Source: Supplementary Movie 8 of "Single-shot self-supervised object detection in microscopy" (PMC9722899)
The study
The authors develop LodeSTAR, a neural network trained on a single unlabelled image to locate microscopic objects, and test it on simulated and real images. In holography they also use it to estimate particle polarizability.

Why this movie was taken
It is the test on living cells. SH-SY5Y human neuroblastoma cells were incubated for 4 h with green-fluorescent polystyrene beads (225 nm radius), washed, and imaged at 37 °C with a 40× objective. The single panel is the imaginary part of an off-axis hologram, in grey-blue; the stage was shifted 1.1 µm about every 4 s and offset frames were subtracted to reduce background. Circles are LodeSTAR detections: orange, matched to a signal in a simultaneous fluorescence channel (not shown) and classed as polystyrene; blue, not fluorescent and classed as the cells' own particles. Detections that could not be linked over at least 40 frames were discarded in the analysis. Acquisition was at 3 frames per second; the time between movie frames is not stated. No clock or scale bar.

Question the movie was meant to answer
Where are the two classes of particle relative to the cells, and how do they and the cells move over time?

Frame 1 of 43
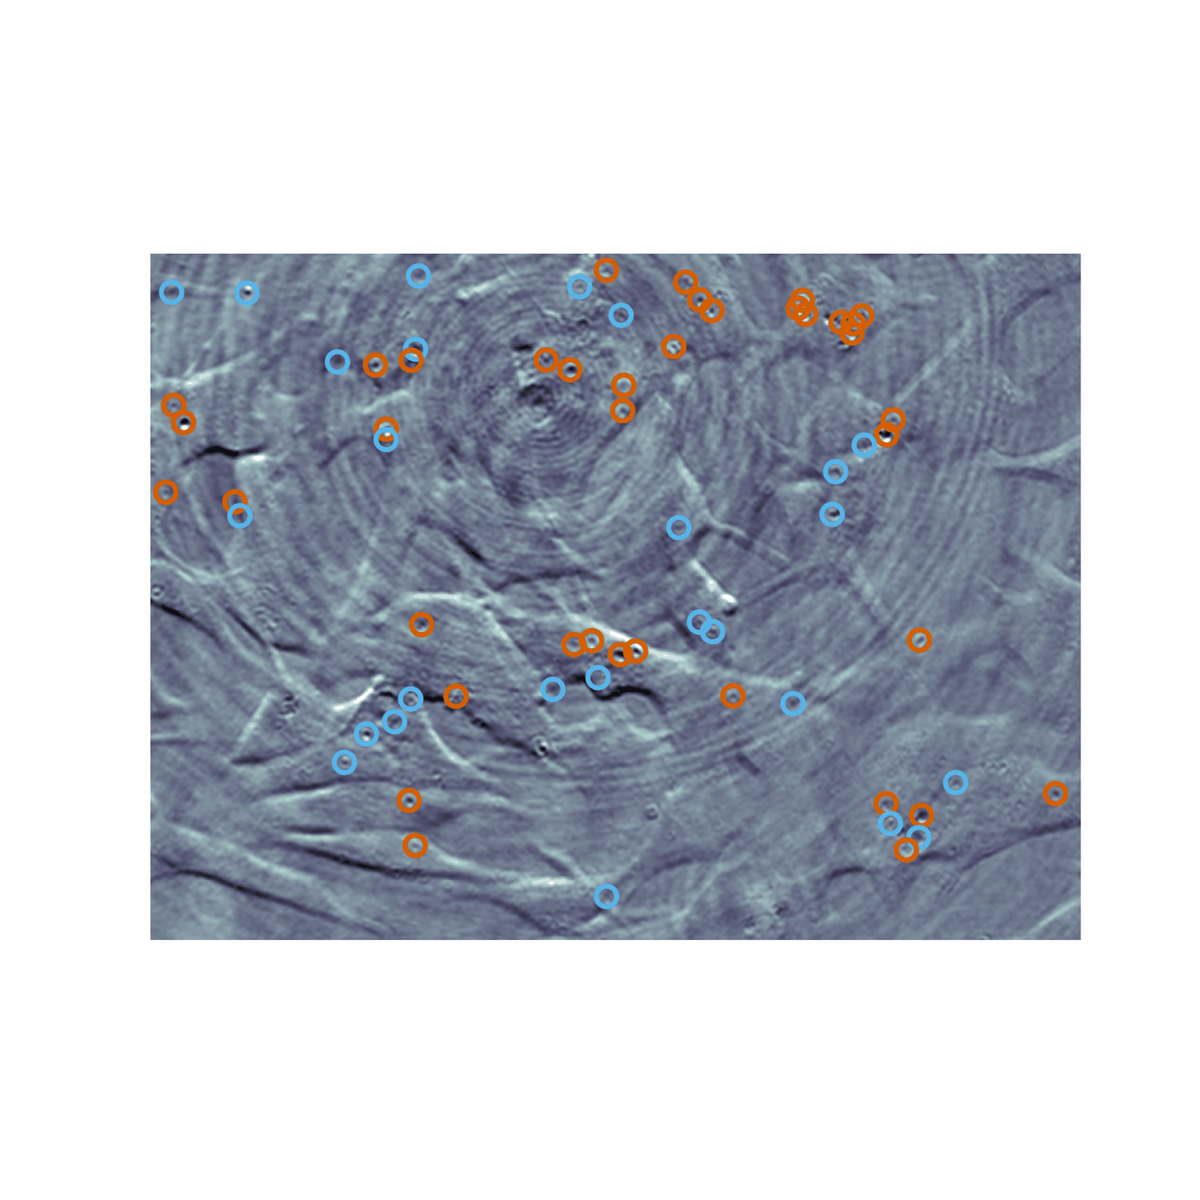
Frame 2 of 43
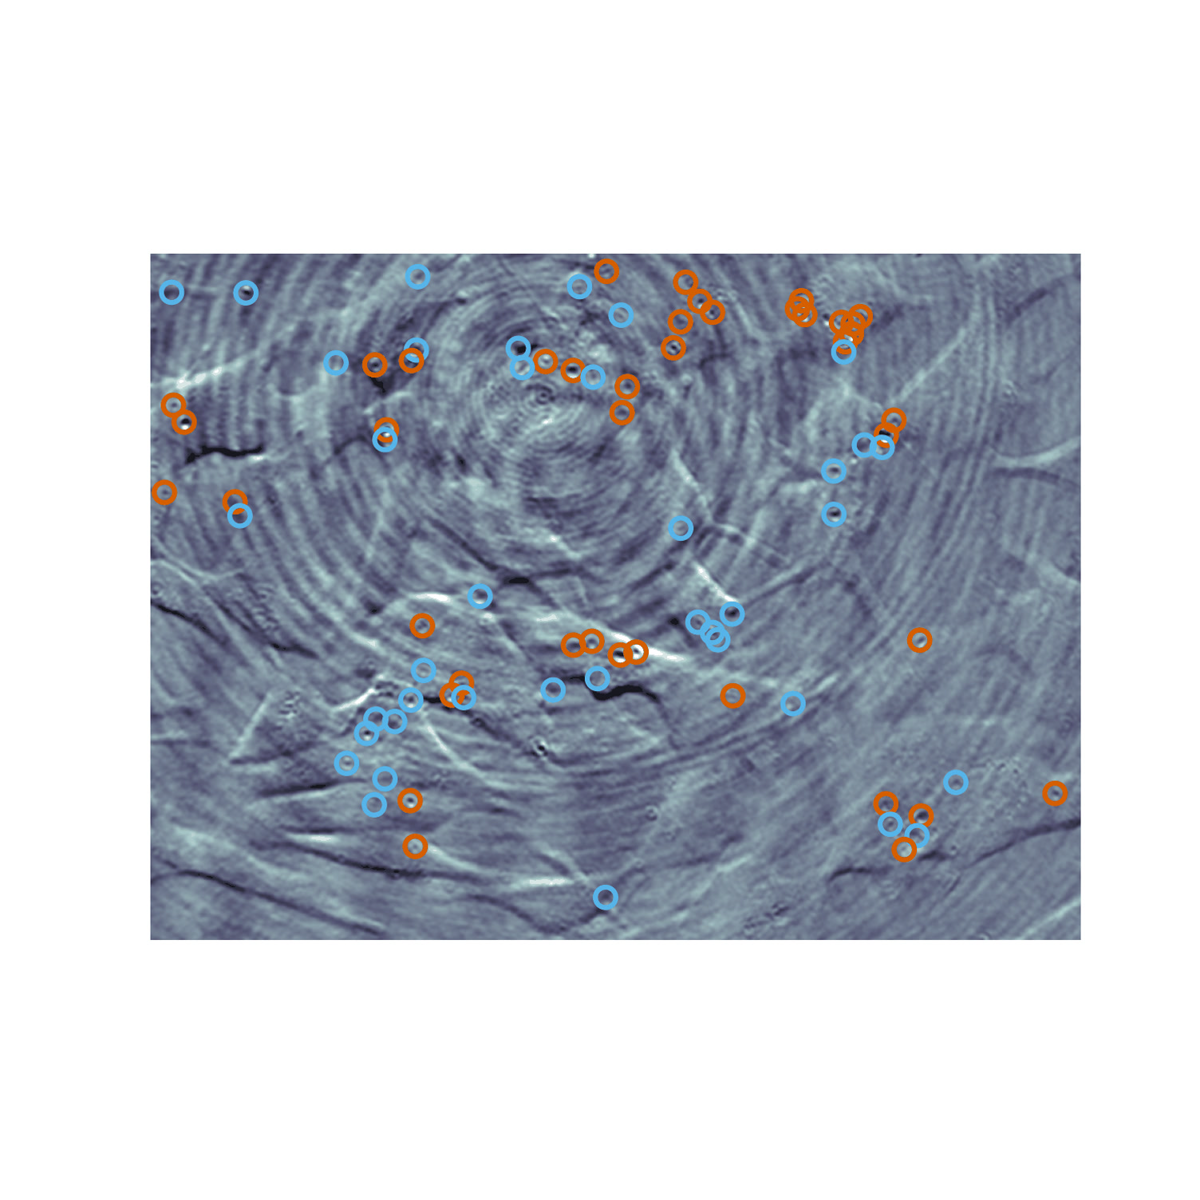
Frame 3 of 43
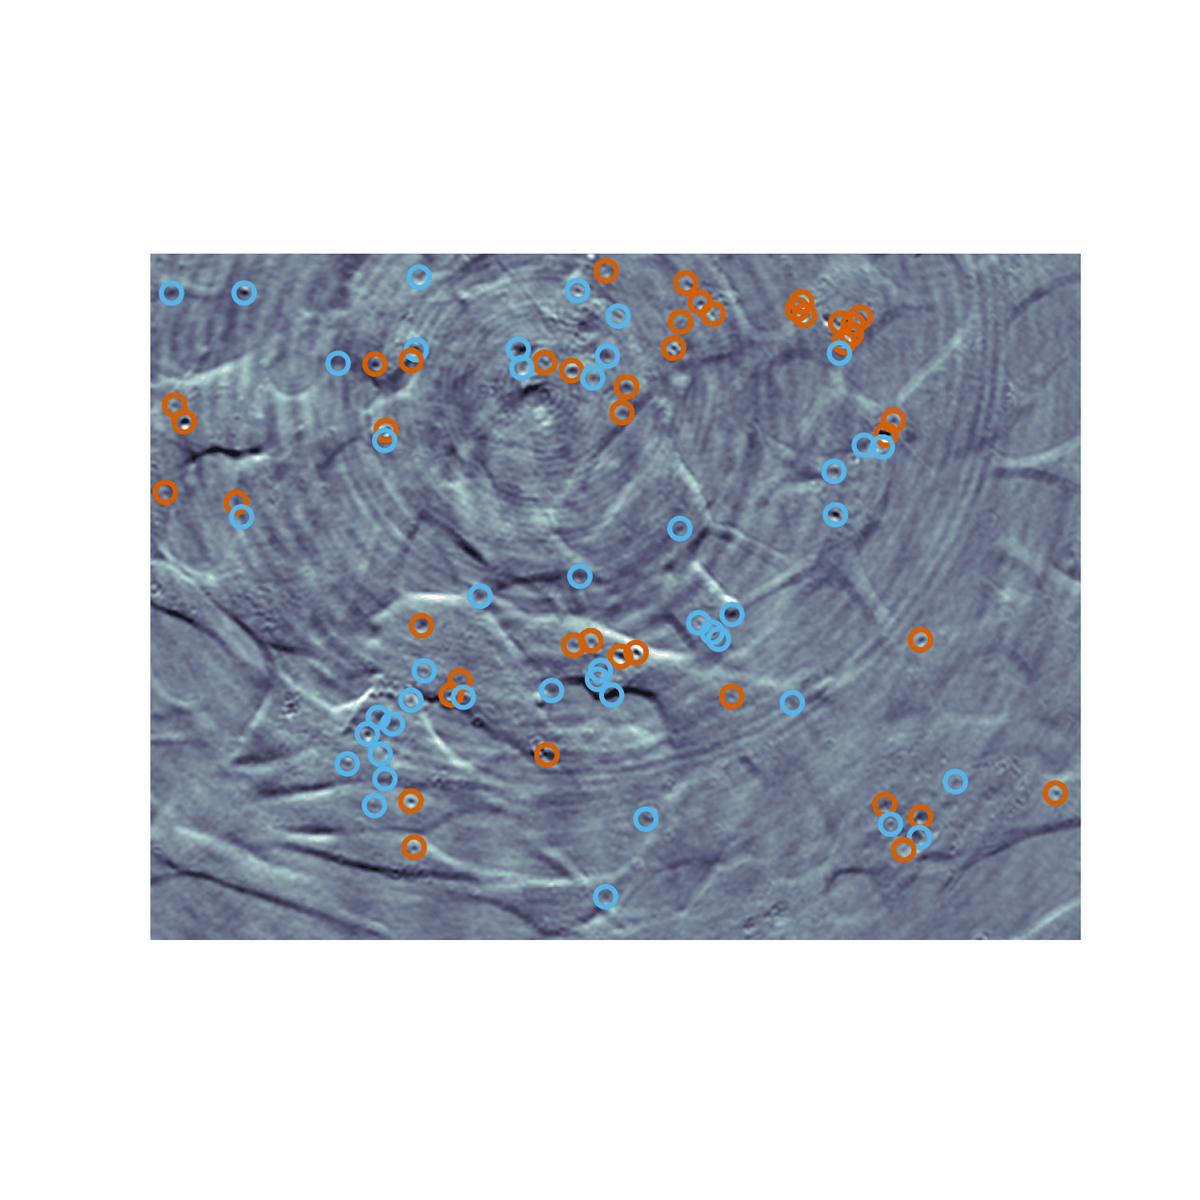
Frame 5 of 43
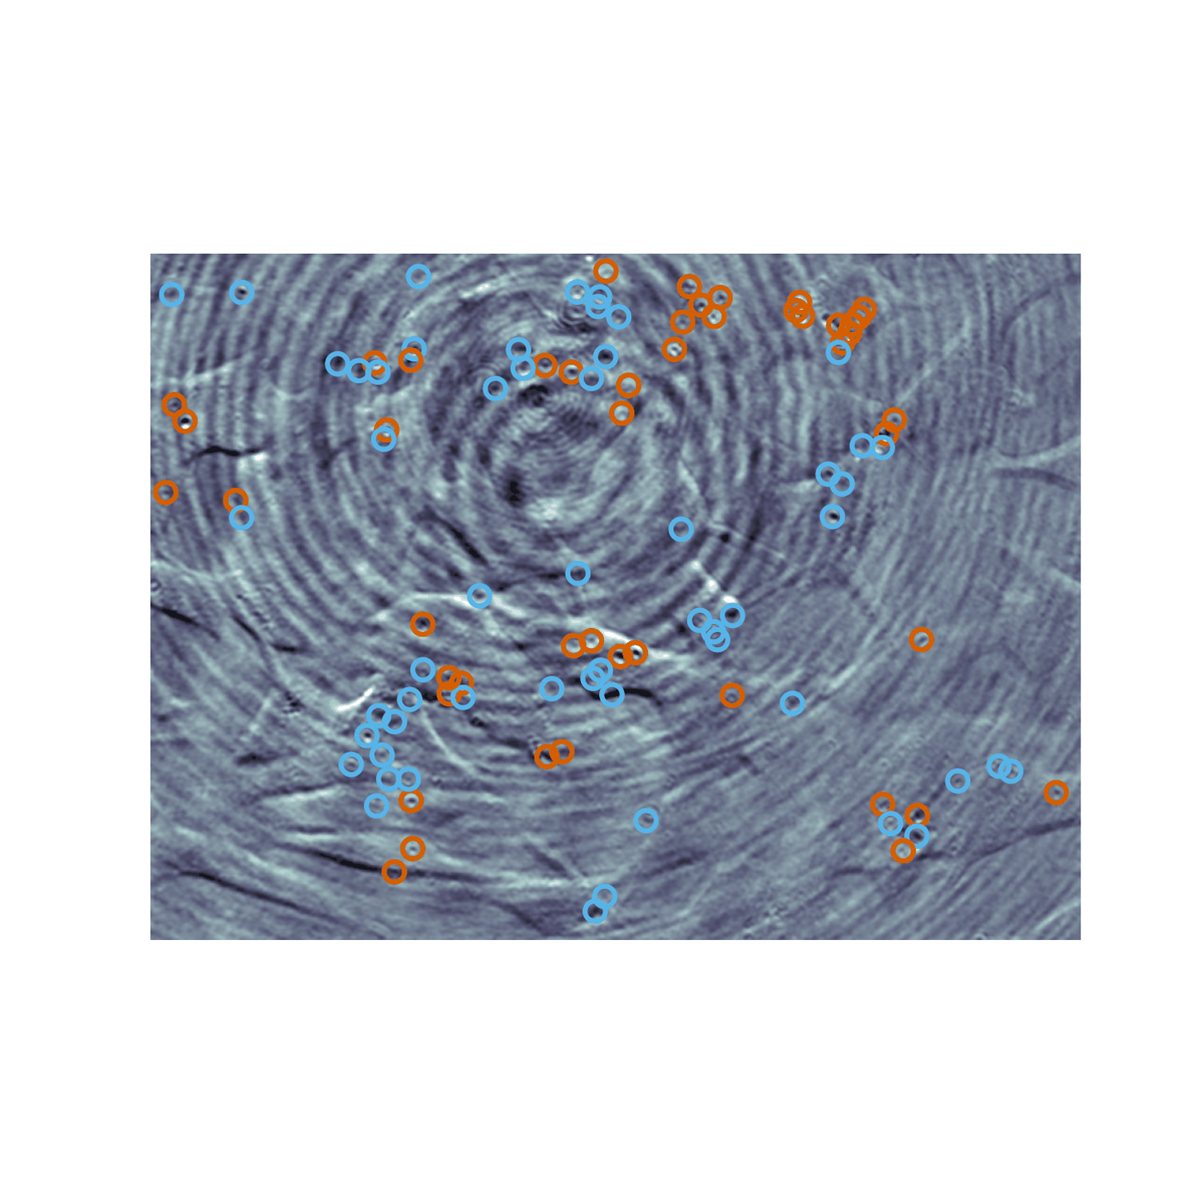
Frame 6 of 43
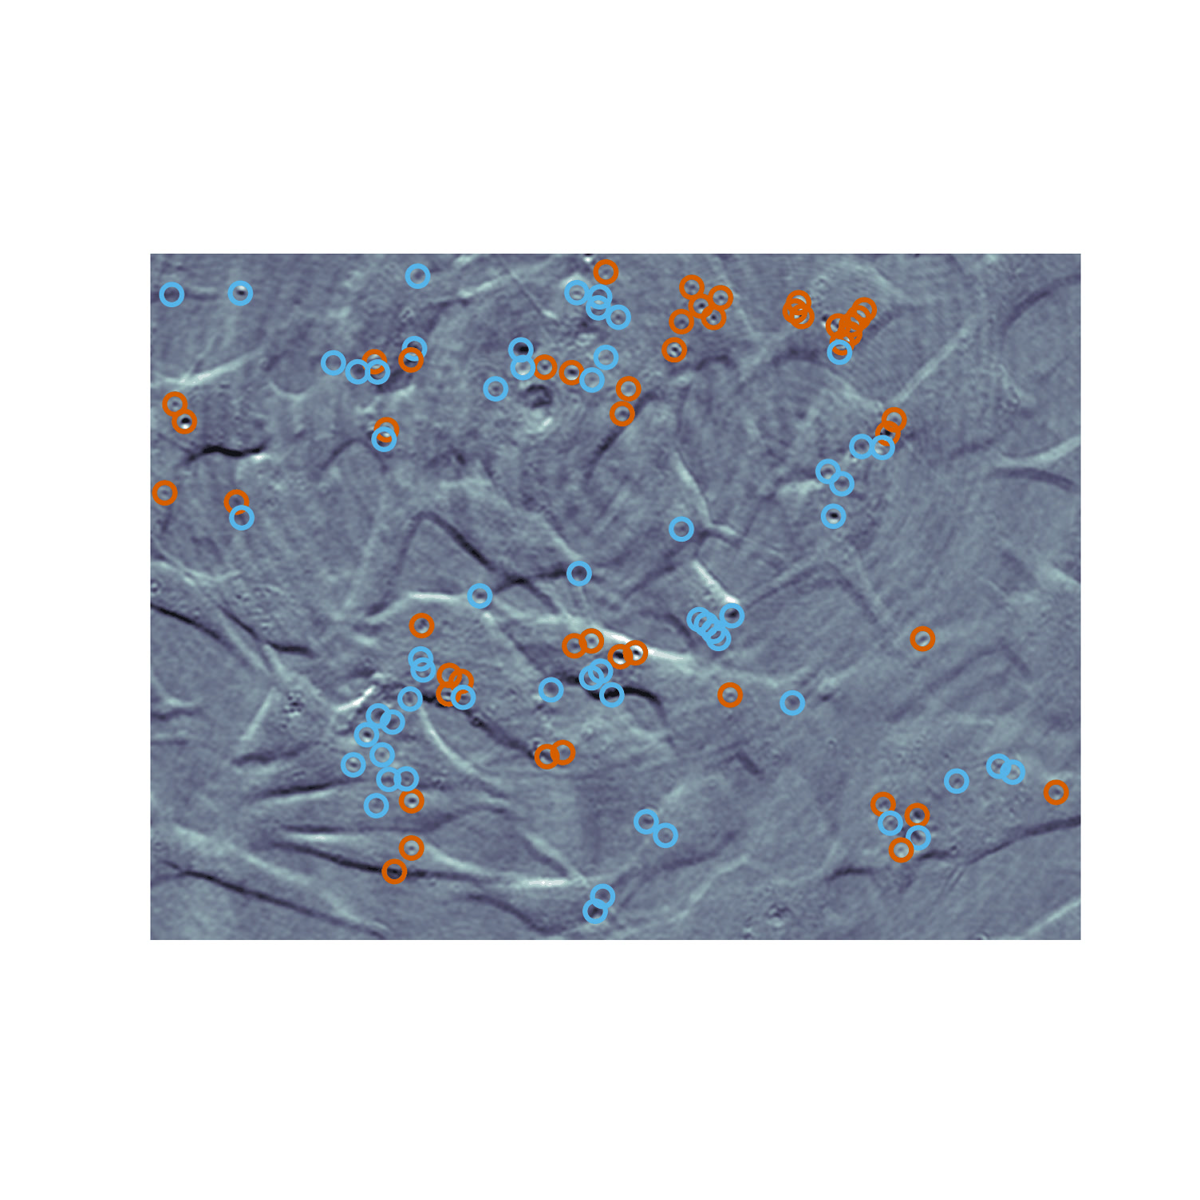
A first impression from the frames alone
Cargo converges along the long axis while spreading across it, although the outline looks still. My notes said the bead row barely moved, but comparing the first and last sheets shows slow deformation. The lone bead under the arch moves toward the row and upward by roughly 0.7 marker widths. The row's two far beads move back toward it and downward by roughly half a width, and these shifts build up through frames 10, 20 and 38. A bead on the dark lower margin (frames 8-43) moves down by about half a width. The lone bead and far row beads therefore end nearly a marker width closer, while the arch bead and lower-margin bead end nearly a width further apart. Inference: the cell body may be shortening and broadening, as in actomyosin contraction at roughly constant volume, so the particles would act as strain gauges. Independent slow transport, or beads in overlapping cells, could mimic this from so few points. Distances are read by eye from the sheets.

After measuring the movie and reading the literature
Bead shifts do not show one cell contracting
A few beads really do shift slowly as described, but the cell outlines shift too, the beads seem to sit in two different bodies, and the wider set of particles does not clearly show one cell shortening and widening.

What counts against the finding comes first. The claim needs three things: beads in one cell, one shared deformation, and contraction as its cause. The first looks wrong but needs a membrane stain to settle; the second is not convincingly supported; the third cannot be tested in this movie.

The individual shifts are real. Four of the five named beads were tracked to the end; three move 0.5-0.7 of a marker width, the near row bead very little, and the fifth is lost after frame 19. The background does not drift. The lone bead and far row bead end half a marker closer; the lone and lower beads end 0.7 of a marker further apart.

But the outline is not still. The row's two margins descend by about 7 and 9 px, and the arch cell's lower-right margin by about 11 px, while the arch top hardly rises. Undoing the shear of the difference image shows two bodies, one under the arch and one with the bead row, with a dark gap in both the early and late composites. That they are separate cells is inferred.

A single affine deformation has the claimed sign and beats shuffled tracks (48 tracks, leave-one-out R2 0.14). It fades with the longest tracks, and 15 of 50 windows elsewhere pass the same test, so the test mostly reports that neighbours move alike. Arch-row pairs converge in 23 of 45 cases for the longer tracks and 238 of 390 for the full set. The test usually finds an injected 10% strain but often misses 5%, so a small shared strain remains possible.

Are the row beads instead carried by their moving body? This is plausible but not shown. Nine of 13 row tracks go down with the margins, against 96 of 196 elsewhere; about five go at the margins' rate. The far bead's timing fits the upper margin (r=0.86), yet 5 of 59 tracks outside the row fit as well, and only one of three long row tracks does. The lone bead outruns its own margin, for which ordinary cargo transport is enough.

The source paper shows this field as a snapshot with polarizability histograms and, in the text read, no displacement analysis. That particles combine cell motion with their own is known, most closely from amoebae (PMC5155589); what is new here is only one field of another cell type. No other movie repeats the sample. Real shifts, unsupported interpretation, low interest.

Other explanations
1) One cell shortening and broadening with beads as strain gauges (about 10%). For: one affine fit has the claimed sign (eigen-strains -4.5%, +6.1%; n=48 tracks) and beats shuffling (leave-one-out R2 0.14, p<0.001); it also beats two rigid bodies (0.08-0.18 v 0.01-0.03). Against: R2 0.01, p=0.09 with tracks of 30 frames or more (n=9); 15 of 50 control windows also pass p<0.05; beads appear to lie in two bodies; margins move. Power: injected 10% strain found in 67-100% of trials, 5% in only 17-48%, so a strain of a few percent is not excluded.
2) Purely independent transport of every bead (about 35%, overlapping the best explanation). For: short-step correlations 0.17, -0.16, 0.27 between beads; ordinary size, since 43 long tracks shift 0.9-39.5 px; the controls in a check. Against: margins do shift beside the row beads.
3) Deformation confined to the row body (about 15%): affine leave-one-out 0.76 with 6 tracks (p=0.003) and 0.23 with 15; few, overlapping, non-independent tracks, and the field-wide false-positive rate applies.
4) Stage drift, refocus or detection artefact (<3%): static background, gradual tracks.

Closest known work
Nearest: PMC5155589 (passages read): in Acanthamoeba, cell locomotion contributes to intracellular particle motion, with further motion relative to the centroid. Same: particle motion mixes cell motion and own motion. Differs: fast amoeba, endogenous particles, myosin tested.
PMC9035719 (passages read): endocytosed cargo shows heterogeneous, laterally directed transport on microtubules in A549 cells; the ordinary account of a bead such as the lone one.
PMC6264906 (passages read): starfish oocyte flows follow from surface deformation; same strain-gauge idea, but a 180 µm cell and a full flow field.
PMC2737638 (passages read): beads in fibroblasts with blebbistatin, thermal rather than myosin forces; 20 s movies, no strain field.
PMC9722899 is the source. PMC10866705 seen as abstract only.
Left as new: only the case itself, beads in SH-SY5Y cells, one field; no new principle.

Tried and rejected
Claim withdrawn from my first version: that the far bead's timing (r=0.86) shows it rides the row margin; the controls in a check do not support it. Cumulative correlations between monotonic series are high for almost any pair (|r| often about 0.9) and carry no weight. Short-step correlations with unrelated edges also reach |r| 0.5-0.7.
Adjacent rings as opposite-sign copies of one bead: no single dominant pair offset, both lobes lie within one ring in the zooms; not supported.
Two-rigid and two-affine models: do not generalise.
Template matching of the row's upper margin slid along the edge (16,10 px); replaced by vertical edge profiles. Profiles that jump between edges (x=510, 520, 640 upper) were not used; the lower-right arch profile also dips mid-movie.
Not possible here: membrane dye, blebbistatin, a second field. No speed given, as the movie has no clock or scale.

